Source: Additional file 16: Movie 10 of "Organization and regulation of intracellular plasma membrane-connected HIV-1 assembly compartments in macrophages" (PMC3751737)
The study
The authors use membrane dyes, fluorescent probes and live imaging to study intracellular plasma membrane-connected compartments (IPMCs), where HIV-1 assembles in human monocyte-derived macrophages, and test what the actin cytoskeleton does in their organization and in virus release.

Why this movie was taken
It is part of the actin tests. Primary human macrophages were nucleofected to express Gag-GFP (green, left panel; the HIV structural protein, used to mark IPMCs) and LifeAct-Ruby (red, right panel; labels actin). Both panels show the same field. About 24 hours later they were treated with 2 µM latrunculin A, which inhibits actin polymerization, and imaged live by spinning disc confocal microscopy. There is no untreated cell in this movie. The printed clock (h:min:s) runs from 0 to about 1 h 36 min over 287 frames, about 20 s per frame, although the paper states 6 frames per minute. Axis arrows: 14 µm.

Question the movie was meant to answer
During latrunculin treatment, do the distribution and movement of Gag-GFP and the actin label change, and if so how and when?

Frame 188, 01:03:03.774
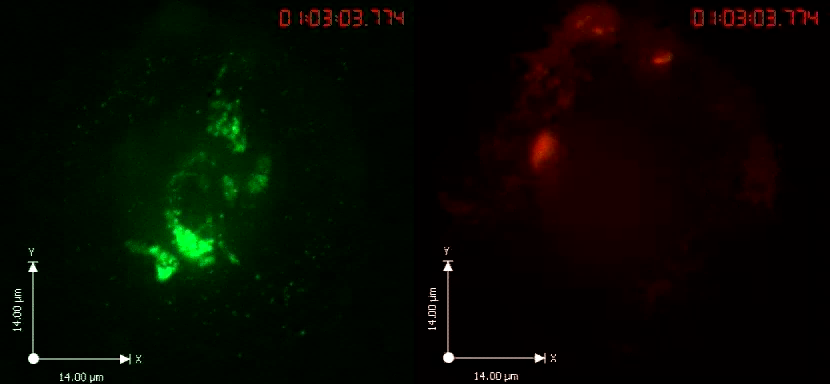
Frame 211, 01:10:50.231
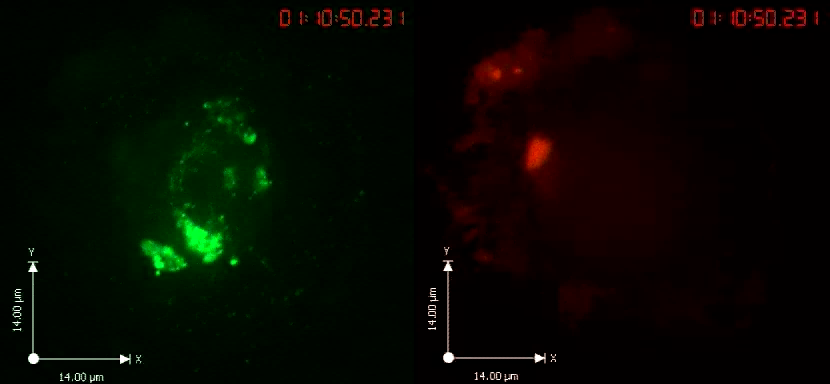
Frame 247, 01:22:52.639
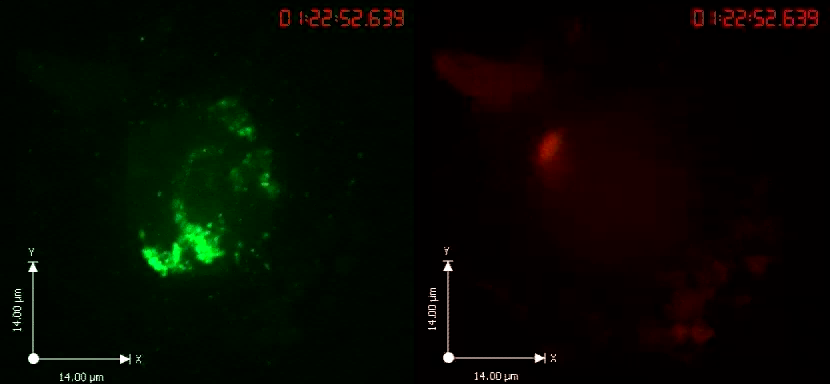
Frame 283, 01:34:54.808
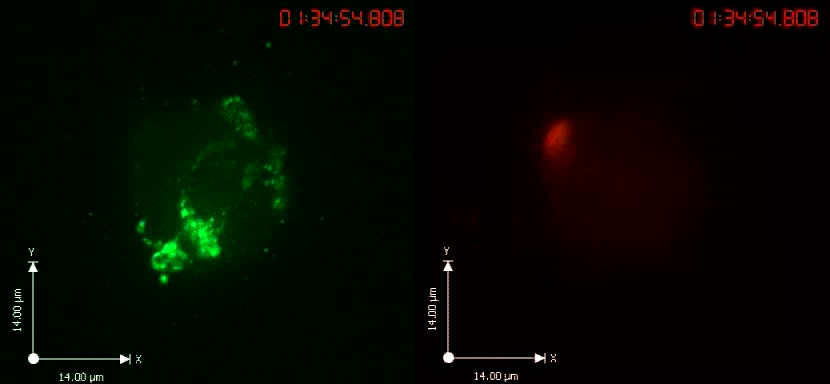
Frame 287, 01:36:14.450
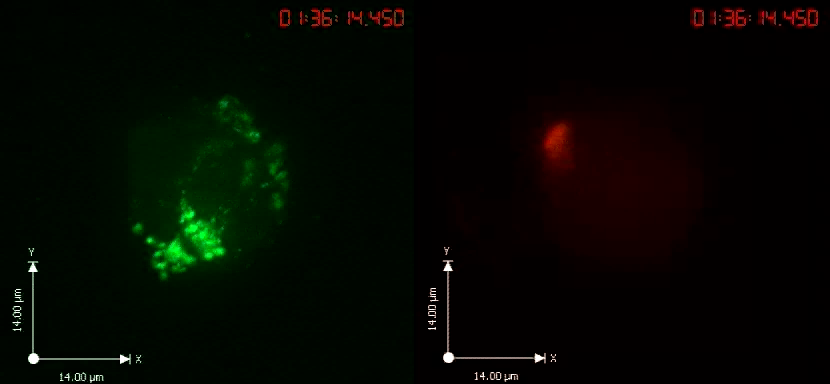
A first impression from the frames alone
A Gag pocket extends a straight tail; a faint thread is already visible before the tail brightens. Seen: near 85 min a faint thread lies below the Gag piece. By about 87 min a bright, segmented tail about 4 µm long occupies this area, and a second arm projects from the same piece. The tail then shortens towards a round spot while the side arm breaks into puncta. LifeAct shows no matching structure. Inference: a membrane tubule was pulled out or filled with Gag, then beaded or rounded up. Microtubule motors, or an existing channel to the surface, could guide it when actin is depleted. The background does not mention tubulation.

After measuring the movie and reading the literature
A late viral-protein tail extends, then shortens
In one drug-treated macrophage, one thin thread of HIV Gag protein about 5 µm long appeared beside a Gag compartment, brightened abruptly (partly because the focus shifted) and then shortened into a bead; the paper already shows similar threads in an untreated cell and virus lined up in a thin tail in a fixed drug-treated cell.

What this movie cannot test comes first: it has no z-stack, membrane dye, microtubule label or matched control, so what the tail is made of and why it moves stay open.

The tail itself is real, once, in one cell. Below the Gag piece left of the dense lobe nothing is visible to frame 252. By 253-254 a faint, hooked thread 4-5 µm long is there, and it keeps roughly its path to 258. At 259 it turns bright within 20 s, its tip hardly moving. It reaches about 5.3 µm, then shortens over about 9 minutes to a round spot. A side arm breaks into puncta. No tail-shaped actin signal was seen in the frames viewed. The first reader's order of events holds, except that the thread starts curved.

The sudden brightening needs trimming. The surface lamella is visible in frames 259-262 only, and its signal steps up and down with the tail; peripheral puncta rise from 31 to 50. This is a focal-plane change that whole-image sharpness missed. Frame-to-frame changes correlate at 0.70. Focus is not all: afterwards the tail box still held 12.8k against 5.3k before. In 263-285 the tail shortens without losing signal and without following the focus proxy (r=-0.05). This favours gathering of contents into a bead, though a tube tilting upright is not excluded.

Is latrunculin the cause? Untested. Similar threads occur in 1 of 2 untreated Gag cells (S15; none in S14). The full sequence with rounding was seen in neither. An automated count gave 0.94-1.04 events per 10 minutes in the treated cell, 0.54 in S15 and none in S14. That leans towards the treated cell, but with one cell each and many merged outlines in the treated count it proves nothing.

The paper already contains the kind. It reports Gag in thin channels from IPMCs and marks them in Figure 6E. Figure S5C, after latrunculin, shows p24-labelled particles in a single-file narrow tail below an IPMC, without comment in the caption. Figure 6F shows this cell but jumps from 60 to 96 min, leaving the episode out. Bennett et al. describe virion-filled tubes up to about 5 µm, and Gaudin et al. transient surface connections.

What remains new is a single time course: a Gag tail appearing, brightening, shortening and beading under latrunculin. It is a new case of a known kind, of modest interest. Repeating the imaging as z-stacks with a membrane dye, in matched treated and untreated cells, would decide between tubule retraction and tilt, and test the drug.

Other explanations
1. A tubule of fixed length tilting or moving through focus: about 0.25. For: both large tail steps match focus steps, correlation 0.70. Against: the thread appears at 252-254 without a lamella or puncta step; shortening in 263-285 keeps its signal and ignores the focus proxy. Tilting a tube upright could also concentrate signal in a spot, so this is not excluded without z.
2. Latrunculin-specific tubulation or pearling: about 0.15 as a drug-specific cause (can overlap with the main reading). For: automated events cluster late (7-8 of 9-10 after frame 180) and S14 has none. Against: rates 0.94-1.04 per 10 min treated and 0.54 (S15), 0.0 (S14) untreated, one cell each, and the treated count is unreliable because many detected shapes are merged outlines 'longer' than 14 µm.
3. Microtubule motor pulling: cannot be rated; no label. Appearance within 40-60 s also fits Gag entering an existing channel.
4. Noise, compression or bleed-through: under 0.02; the structure lasts over 30 frames.

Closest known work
PMC3751737 (source, opened): nearest. Live thin Gag channels in an untreated cell and, in Fig S5C, a single-file particle tail in a latrunculin-treated fixed cell. Left as new: only the time course of one such tail under latrunculin (appearance, brightening, shortening, bead).
PMC2743285 Bennett 2009 (opened in part): virion-filled surface-connected tubes, 150-200 nm wide, up to about 5 µm; fixed cells, no drug.
PMC3726685 Gaudin 2013 (opened in part): live Gag-iGFP compartments, transient surface connections, cites KIF3A movement; no latrunculin or tail retraction in passages read.
PMC11925468 (opened in part): tubules carrying virus-like particles in macrophages; concerns uptake.
PMC2267008: search listing only, not opened.
Searches on latrunculin tubulation or pearling gave no macrophage or HIV match.

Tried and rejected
Whole-image sharpness and mean do not change at frame 259 and would have missed the focus shift. First measuring script failed on the scale arrow, rerun in a check. Path lengths at the low threshold are inflated by specks in frames such as 244 and 272, so a fixed-threshold tip was used for speed. The earlier claim of r=0.74/0.73 between tail signal and puncta/lamella in 259-287 mixes shared decline; differences give 0.70, 0.36 without the two jumps. An early rod brightens 2.7-fold at frames 55-56 without a lamella step, so not every sudden rise is focus. Automated thread count: finds the tail (258-261 or 258-266) and S15 threads, none in S14, but main-movie counts include merged outlines and were not hand-checked; S14 was enlarged from coarser pixels (0.21 µm), so faint threads could be missed. Not used as proof of a drug effect.

